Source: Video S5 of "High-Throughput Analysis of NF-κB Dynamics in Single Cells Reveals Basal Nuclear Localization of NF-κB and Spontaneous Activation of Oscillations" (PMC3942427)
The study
The authors film mouse embryonic fibroblasts from a GFP-p65 knock-in mouse, with or without TNF-α, and build software that measures in each cell the share of p65 (an NF-κB subunit) lying in the nucleus over time.

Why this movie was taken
It is an example of the software's segmentation on cells given 10 ng/ml TNF-α, added at the second time point. Green is GFP-p65. White lines are the software's outlines of nucleus (inner, found from Hoechst 33342 stain, not displayed here) and whole cell (outer, GFP above local background). Numbers appear to be cell labels; an 'x' marks a cell detected but not tracked. Single panel; axes appear to be pixels (images 1024 × 1024); no scale bar. Confocal, 20× objective, open pinhole, optical section about 10.7 µm. The number on top appears to be the frame count (000 to 149); the methods give 6 min between frames, for 15 h.

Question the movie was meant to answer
How do the software's nuclear and whole-cell outlines compare with the GFP-p65 signal in individual cells over time after TNF-α?

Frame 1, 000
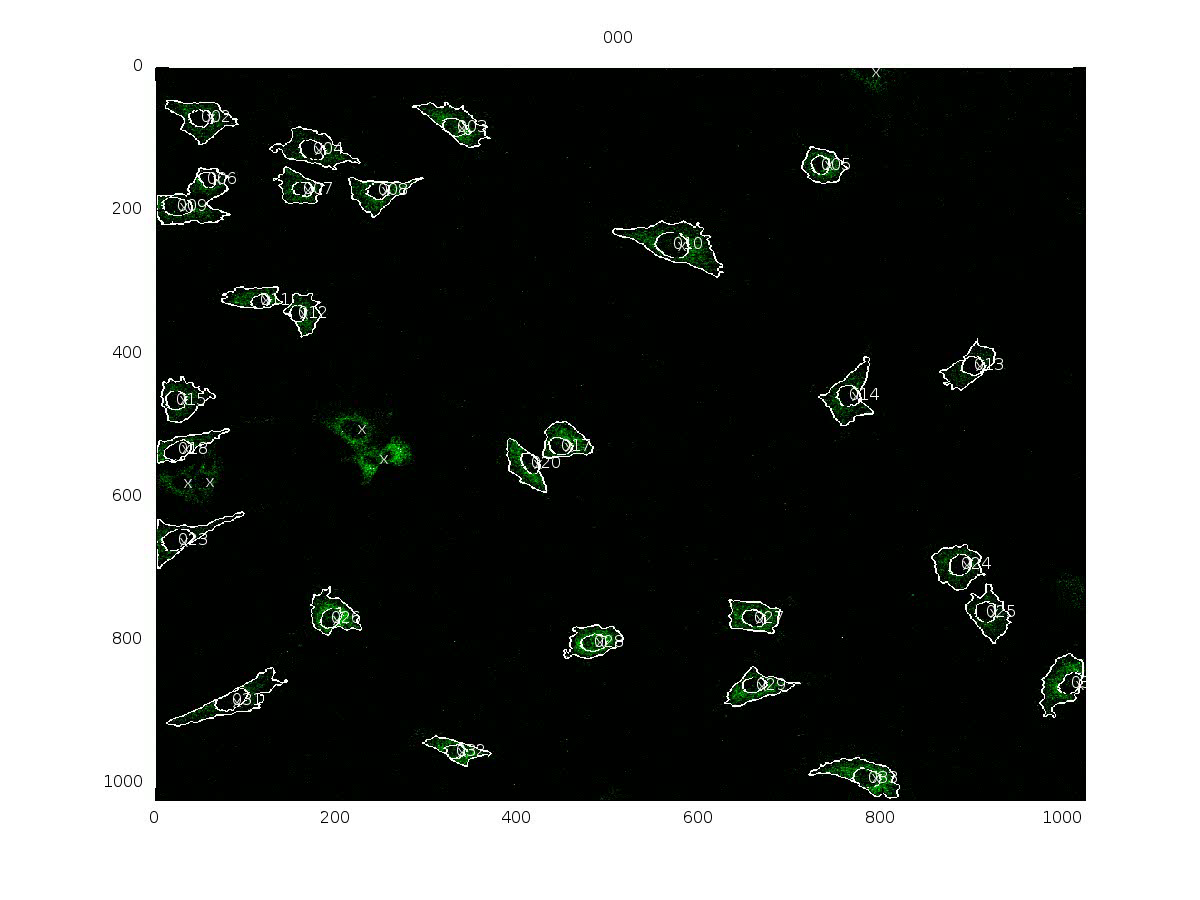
These mouse fibroblasts are at rest, holding their NF-κB in the cytoplasm: GFP-p65 fills the cell body between the two outlines, while the Hoechst-defined nuclei are dark in nearly every tracked cell. Because the GFP is knocked in at the p65 gene, the signal reports p65 made from its own locus, which fits its dimness.

In other work, resting p65 dimers are bound by IκB proteins, which mask nuclear import signals and, in IκBα's case, also promote export, so the dark nucleus reflects a balance of shuttling rather than immobile protein. TNF-α binding to its receptor activates the IKK kinase, which marks IκBα for destruction and frees p65 to enter the nucleus and switch on genes. Among these are IκBα and A20, whose products pull p65 back out and damp the receptor signal, a delayed negative feedback that can produce repeated pulses.

TNF-α arrives at the next time point, so this frame is each cell's baseline. The cells are sparse, mostly spread and spindle-shaped or angular, and differ somewhat in p65 level. The untracked cluster also shows at least one dark nucleus, so its cells probably share this resting state despite lacking outlines.

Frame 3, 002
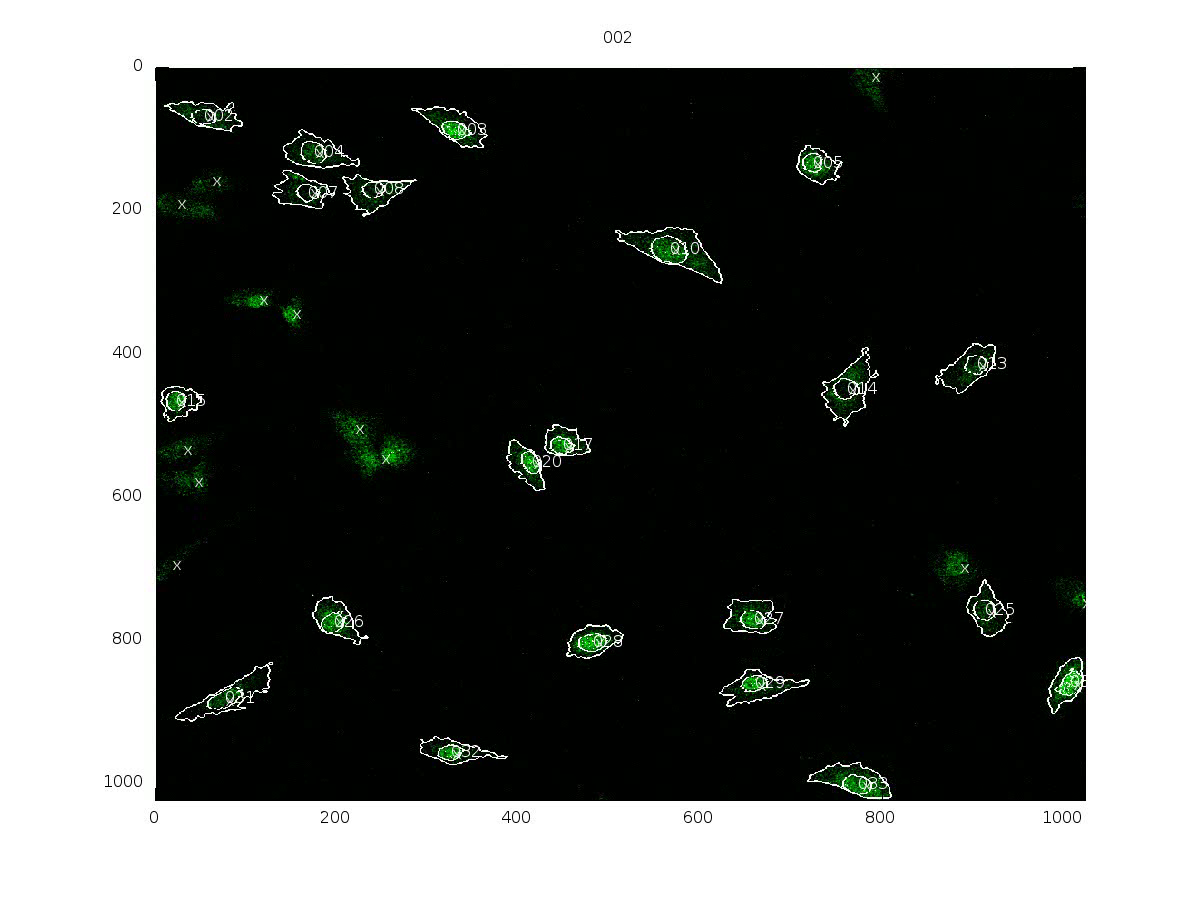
These fibroblasts are answering TNF-α by moving p65 into the nucleus. Nuclei were still mostly dark at count 001, but by 002 GFP-p65 fills many of them and outshines the surrounding cytoplasm, as in cells 003, 010, 015, 020 and 032. The cytoplasm dims as the nucleus brightens, so existing p65 is being relocated; new synthesis would be too slow for a step of nominally 6 minutes. IKK has probably triggered IκBα destruction, exposing p65's import signals and weakening its export. Neither molecule is visible here.

The response is widespread but uneven: in cells 002, 004, 008, 013 and 025 the nucleus has only roughly matched the cytoplasm, and in 007 and 014 it is still darker. They may lag because of differences in receptor number, IKK activation or IκB content, or may settle at a lower level; one time point cannot separate these.

Cells 011 and 012 lost their outlines yet show concentrated central p65, and the untracked cluster's dark nuclei have filled in, so cells marked 'x' are responding too.

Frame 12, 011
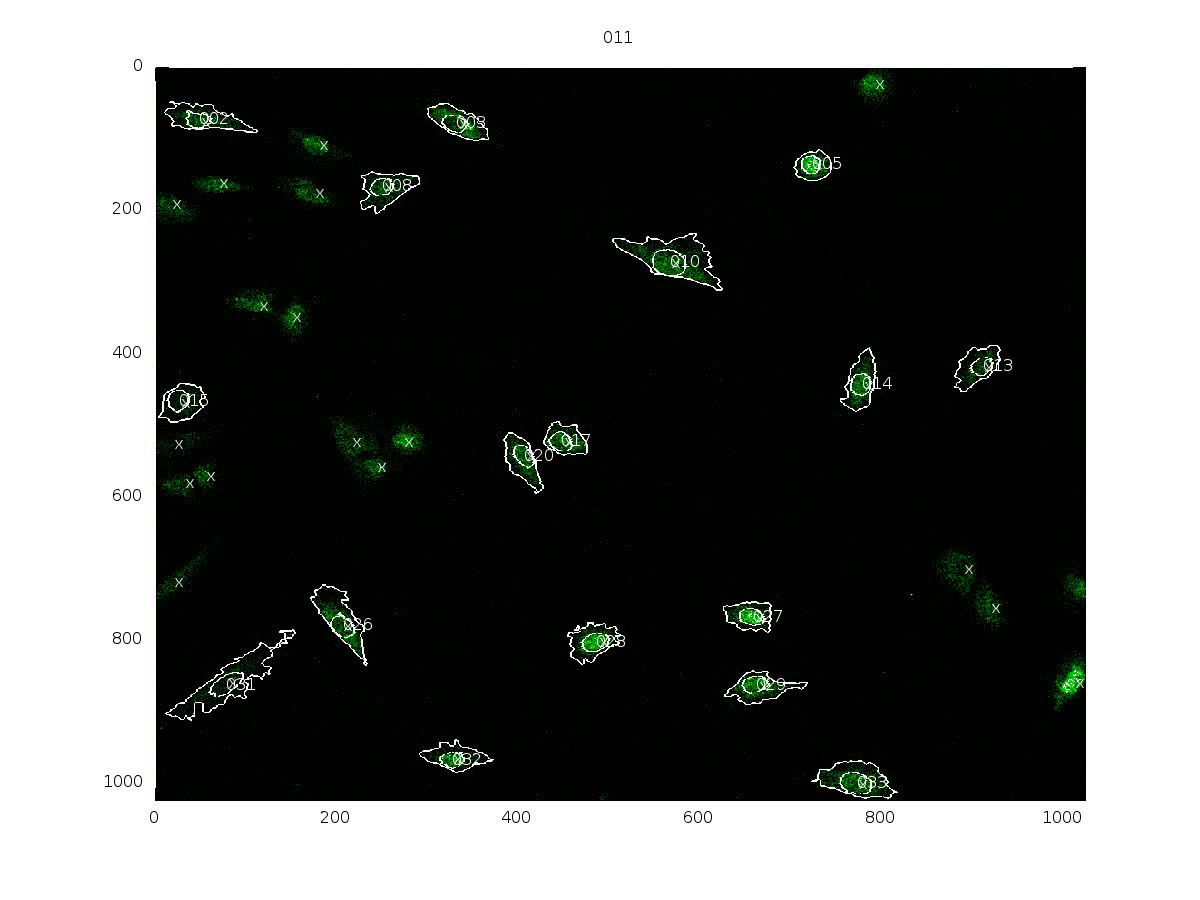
The fibroblasts completed the rise of their first NF-κB pulse and are now sending p65 back to the cytoplasm. Nuclear GFP-p65 was strongest around counts 004 to 006, nominally 20 to 30 minutes after TNF-α, and then declined more slowly than it had risen. By 011, about an hour in, the nuclei of cells 003, 010 and 020 no longer stand out as they did, and signal has returned to the surrounding cytoplasm. Untracked neighbours follow the same course, from compact bright nuclei to diffuse cell bodies.

This return probably reflects newly made IκBα capturing p65 and exporting it, with A20 perhaps damping IKK. The slower fall fits a step that needs transcription and translation, but neither protein is visible here.

The cells are falling out of step: 005, 028, 029 and 032 still hold p65 in the nucleus, whereas 008 never gained a strong nuclear excess, suggesting a weak response rather than only a lag. Cell 005 has also rounded up, which may intensify its signal.

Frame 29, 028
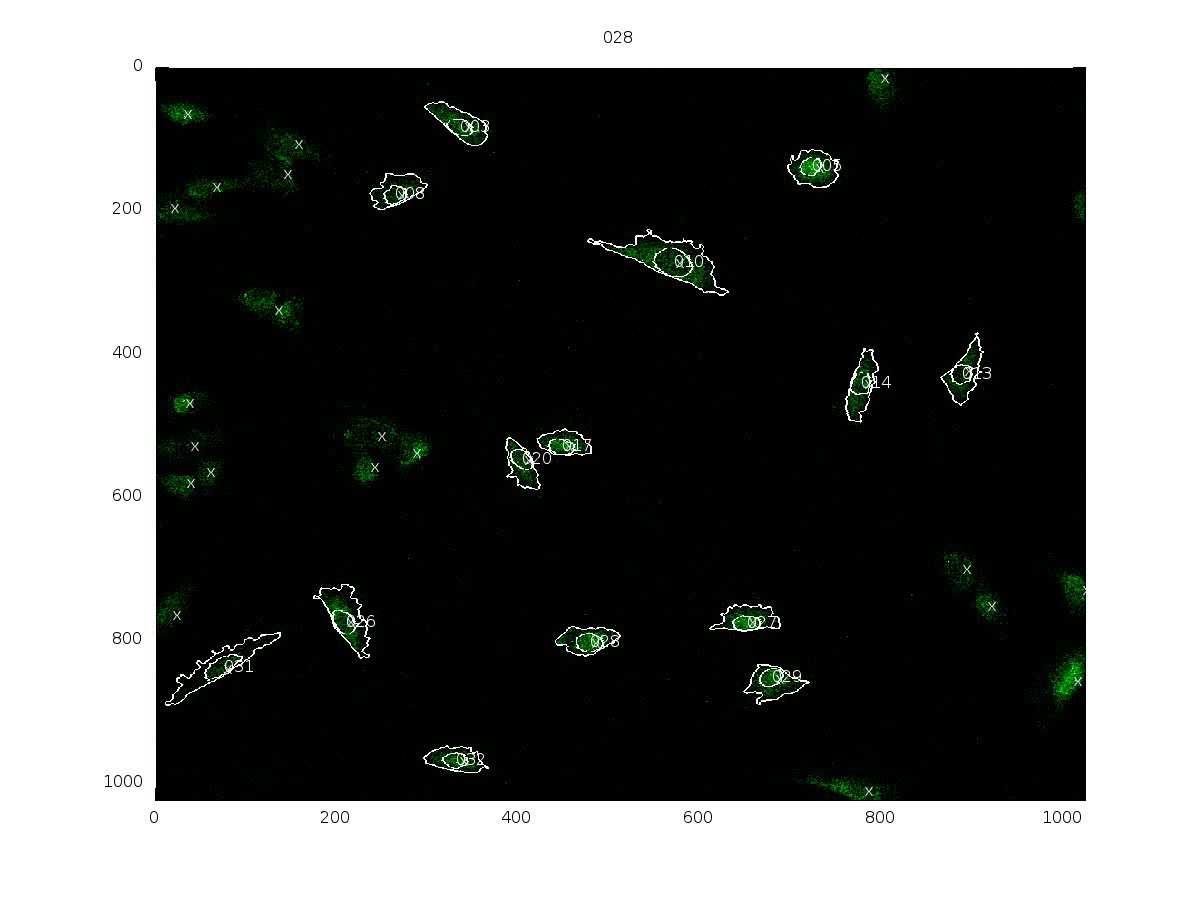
Several of these fibroblasts have run a second NF-κB pulse under continued TNF-α. Their nuclei first empty: 003 and 026 are dark inside by 012 to 014, 010 by 012 to 018, 020 and 029 around 014 to 018, and 014 and 015 by 014 to 018. GFP-p65 then returns. Cell 026's nucleus rises from about 0.6 to nearly 3 times its cytoplasm between 014 and 020, nominally 80 to 115 minutes after TNF-α, and declines by 028; 003 re-enters by 018 to 020; 020 and 029 refill by 022 to 028; 010 and 014 regain only rough evenness. The second peak is weaker and more spread in time than the first, so it hardly shows in the population as a whole.

Remade IκBα probably emptied these nuclei, and its renewed loss while IKK stays active would let p65 back in. In other work on GFP-p65 knock-in fibroblasts, the usual spacing of peaks is about 90 minutes, with only the first peak synchronous (PMC4798970), which fits the gap of roughly 90 minutes seen in 026.

Other cells never empty: 005, 027, 028 and 032 keep a nuclear excess throughout, perhaps through weaker feedback or overlapping pulses. Cell 015, now untracked, looks compact and brighter at 028, which may be re-entry or only a shape change. Cells 002 and 033 lose tracking but remain present.

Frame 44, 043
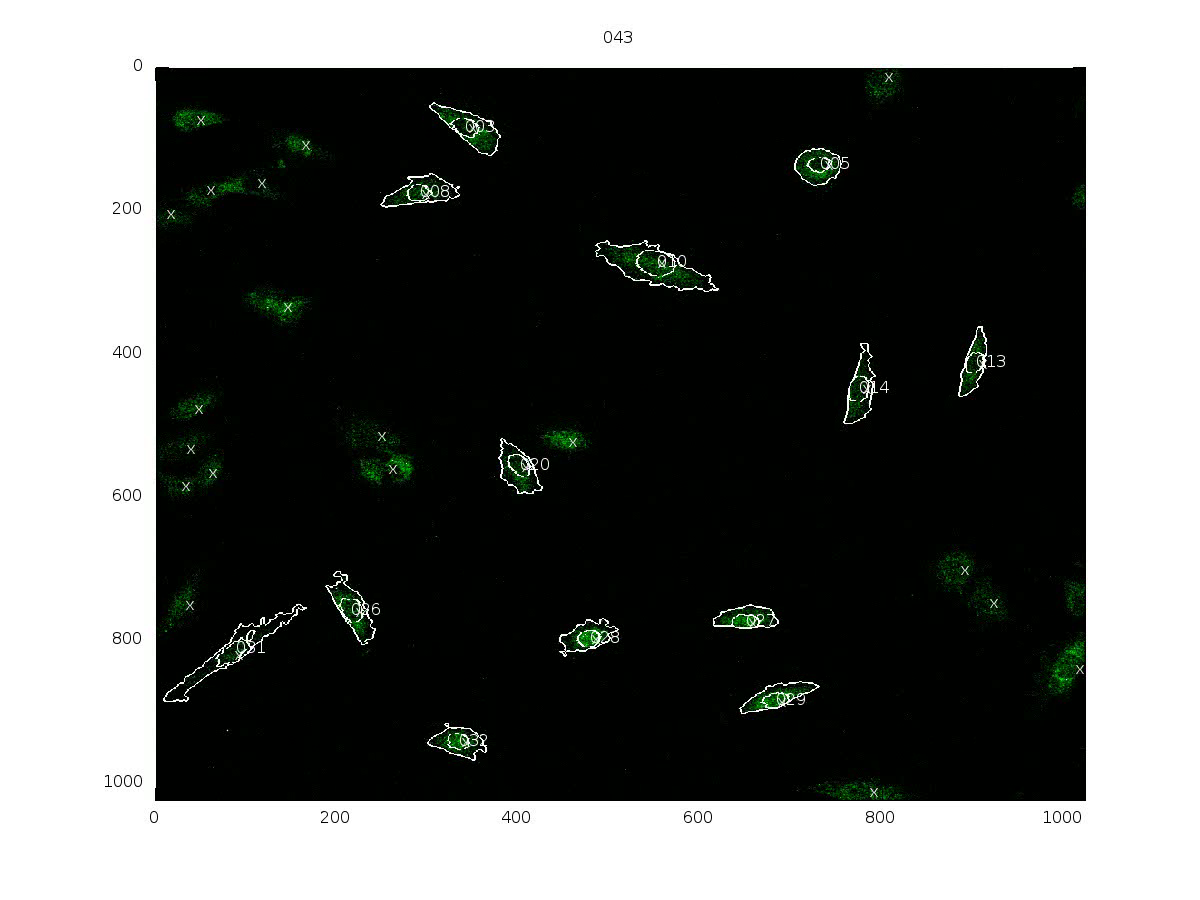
The fibroblasts have gone out of step, with no new shared NF-κB pulse between nominally 2.7 and 4.2 hours after TNF-α. Cells 027, 028 and 029 keep some nuclear excess of GFP-p65, clearest in 028, whereas 003 stays fairly even and 010 holds only slightly more in the nucleus than around it. Cell 014 has emptied its nucleus again by 034. Cell 005 has also moved that way: its nucleus no longer stands out from the cytoplasm by 043, while its outline stays rounded, so rounding alone cannot explain its earlier bright centre.

Continued IKK activity probably keeps degrading part of the remade IκBα, leaving each cell at its own balance of p65 import and export. Small, out-of-step pulses would look similar in cells this dim.

The compact bright cell, probably 015, spreads and dims by 033; its brightness thus came and went with its shape, which weakens the re-entry reading without excluding it.

The cells also keep moving: 029 stretches into a spindle, 031 lengthens, and 008 shifts toward 003. Cell 017 loses its outline but persists, compact and still bright.

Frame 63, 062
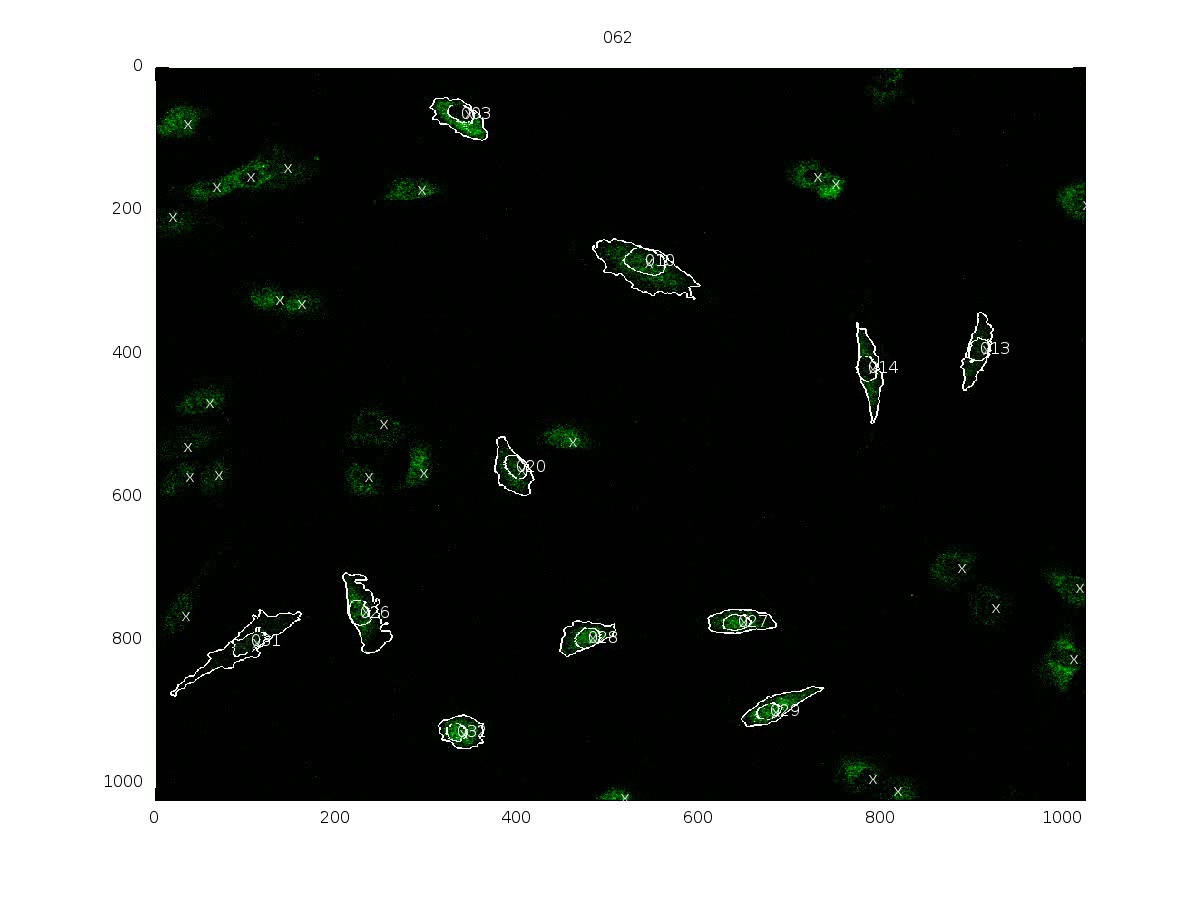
Some fibroblasts are dividing under continued TNF-α. Cell 005 contracts into a compact, bright body from 052, elongates at 059 and is two bodies at 060, which re-spread side by side by 062. A cell at the culture's lower edge does the same at a similar pace: it draws in at 047 to 048, is two bright bodies at 055, and has spread again by 060. Each takes nominally about 50 minutes from contraction to separation, and re-spreading argues against death.

The brightening is probably p65 packed into a thicker, rounder cell rather than an NF-κB pulse. In mitosis the nuclear envelope breaks down, so a nuclear share of p65 loses meaning, and both cells are untracked when they split. At least one of 005's daughters shows a dark centre ringed by GFP-p65 within 6 to 12 minutes of the split, so its nucleus probably re-forms with most p65 left outside.

Among non-dividing cells there is no shared pulse. Cell 003 moves away from its even distribution: from 056 its nucleus is darker than the cytoplasm, suggesting IκB-driven retention or export now outweighs import. Cells 028 and 032 still hold some p65 centrally, though 032 has rounded up, so thickness may contribute.

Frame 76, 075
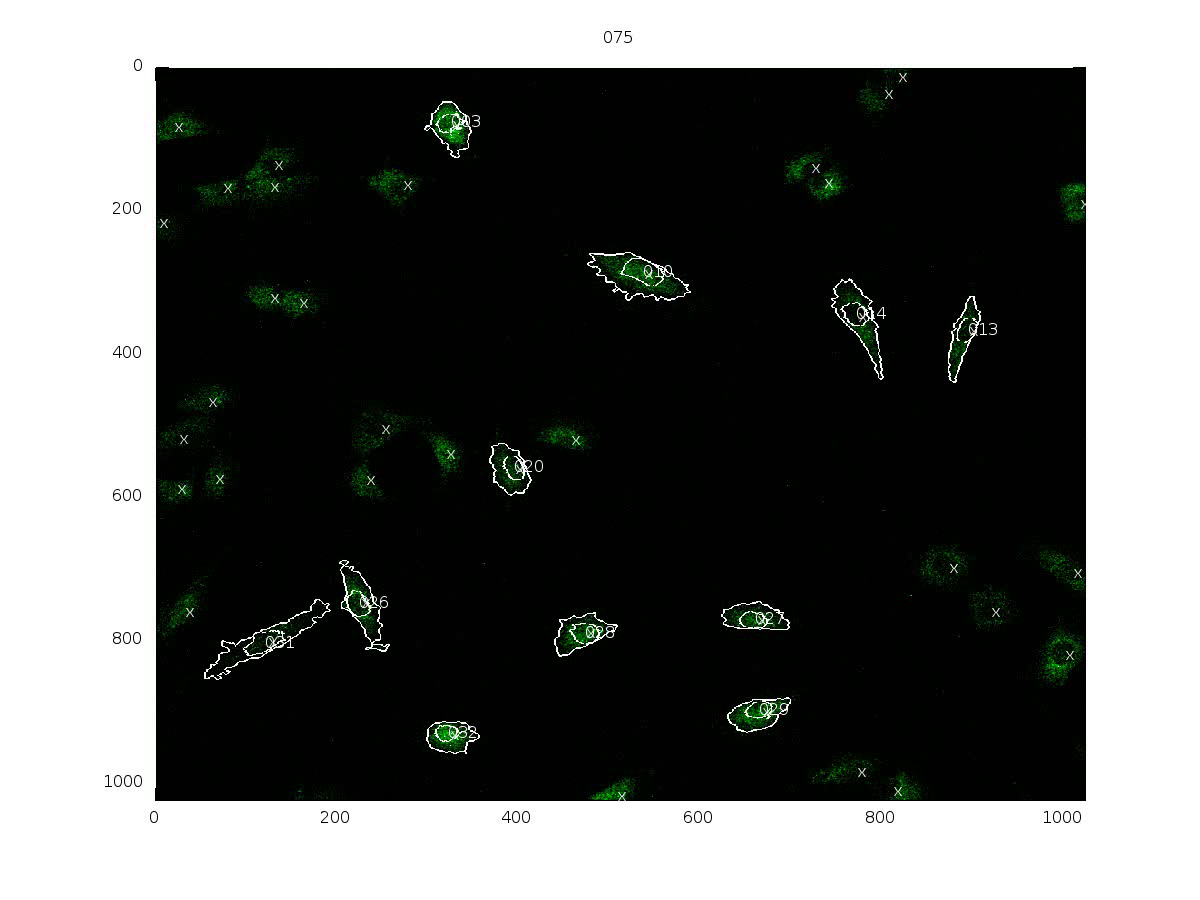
These fibroblasts remain out of step, with no shared NF-κB pulse between nominally 6.2 and 7.5 hours after TNF-α. Several have p65 mostly in the cytoplasm: untracked cells toward the right edge show dark nuclei ringed by GFP-p65 at 075, 003 still carries more signal around its nucleus than in it while it rounds up, and 014's nucleus has about half its cytoplasm's signal. Cells 028 and 032 keep p65 centrally. Cell 032 does so while flattening slightly, so thickness alone probably does not explain its bright centre. The same TNF-α thus leaves neighbours at different balances, probably set by IKK activity and IκB resynthesis.

Cell 014 is migrating: its spindle becomes a wedge with a broad front and a narrowing tail, and its dark nucleus sits toward the front. Cell 029 has drawn in its long process.

In dim cells 013 and 031 the whole-cell outline lengthens and shortens between neighbouring times, probably because thin processes hover at the detection threshold, so their measured nuclear share deserves caution.

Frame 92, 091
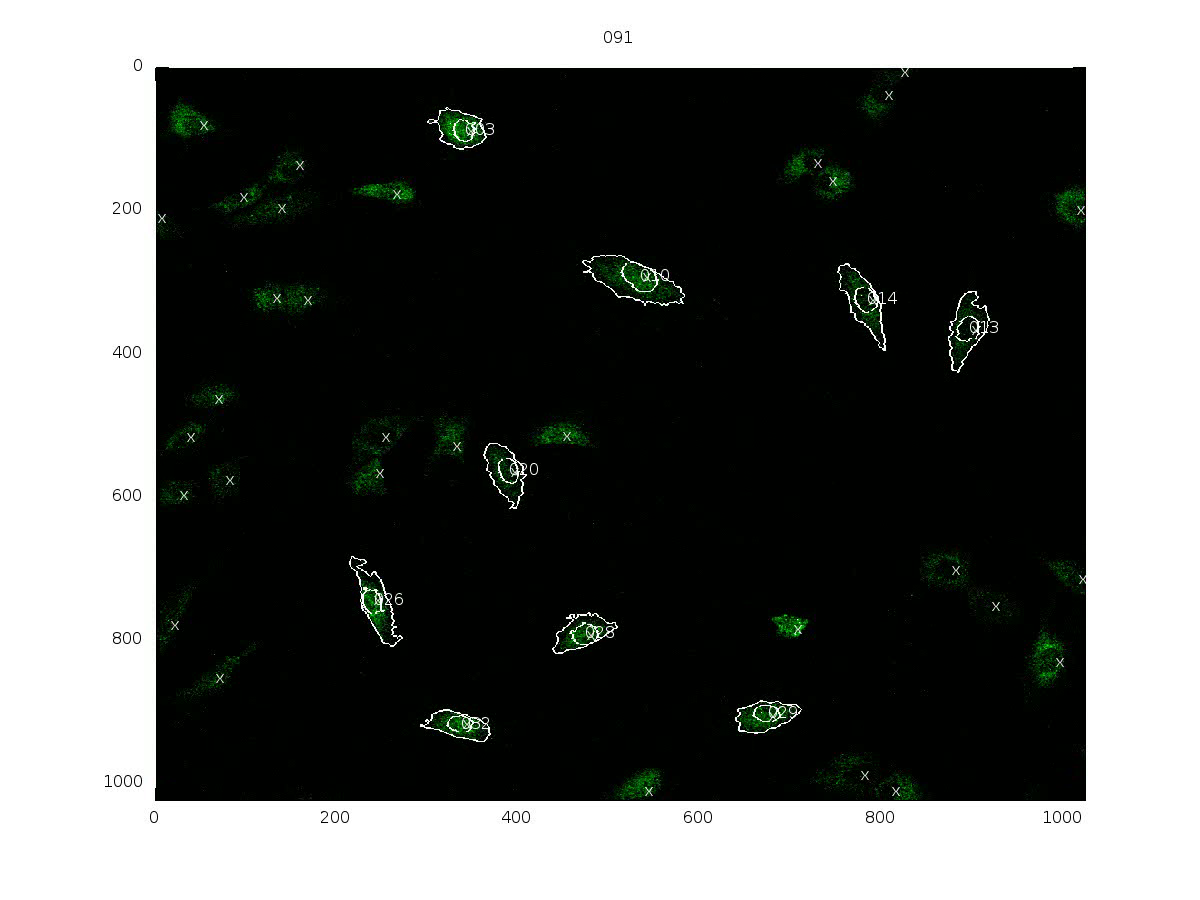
These fibroblasts remain in the asynchronous phase, with no shared NF-κB pulse between nominally 7.5 and 9.1 hours after TNF-α. Cell 003 moves p65 back toward its nucleus: dark inside at 070, it is even or slightly brighter there by 085 to 091. It also rounds up, so thickness may contribute, but its nucleus had stayed dark when it first rounded. Cells near the lower right edge still keep dark nuclei ringed by GFP-p65, while 028 retains some central signal. Cell 032 stretches into a flatter spindle and its bright centre softens, suggesting that thickness contributed more to it than I allowed earlier.

Cell 027 changes fastest: after extending a process it is still spread and tracked at 090, then by 091, nominally within 6 minutes, it is a small, bright, knobbly body without tracking. Mitotic rounding, a contractile retraction or early death could each do this; whether it divides or re-spreads will help tell. Its brightness probably reflects concentration of existing p65, not new synthesis.

Cell 014 pulls in its tail by 080 and then advances broad end first, supporting migration. Cell 031 loses its outline but persists as a faint spindle, in keeping with its signal hovering at the detection threshold.

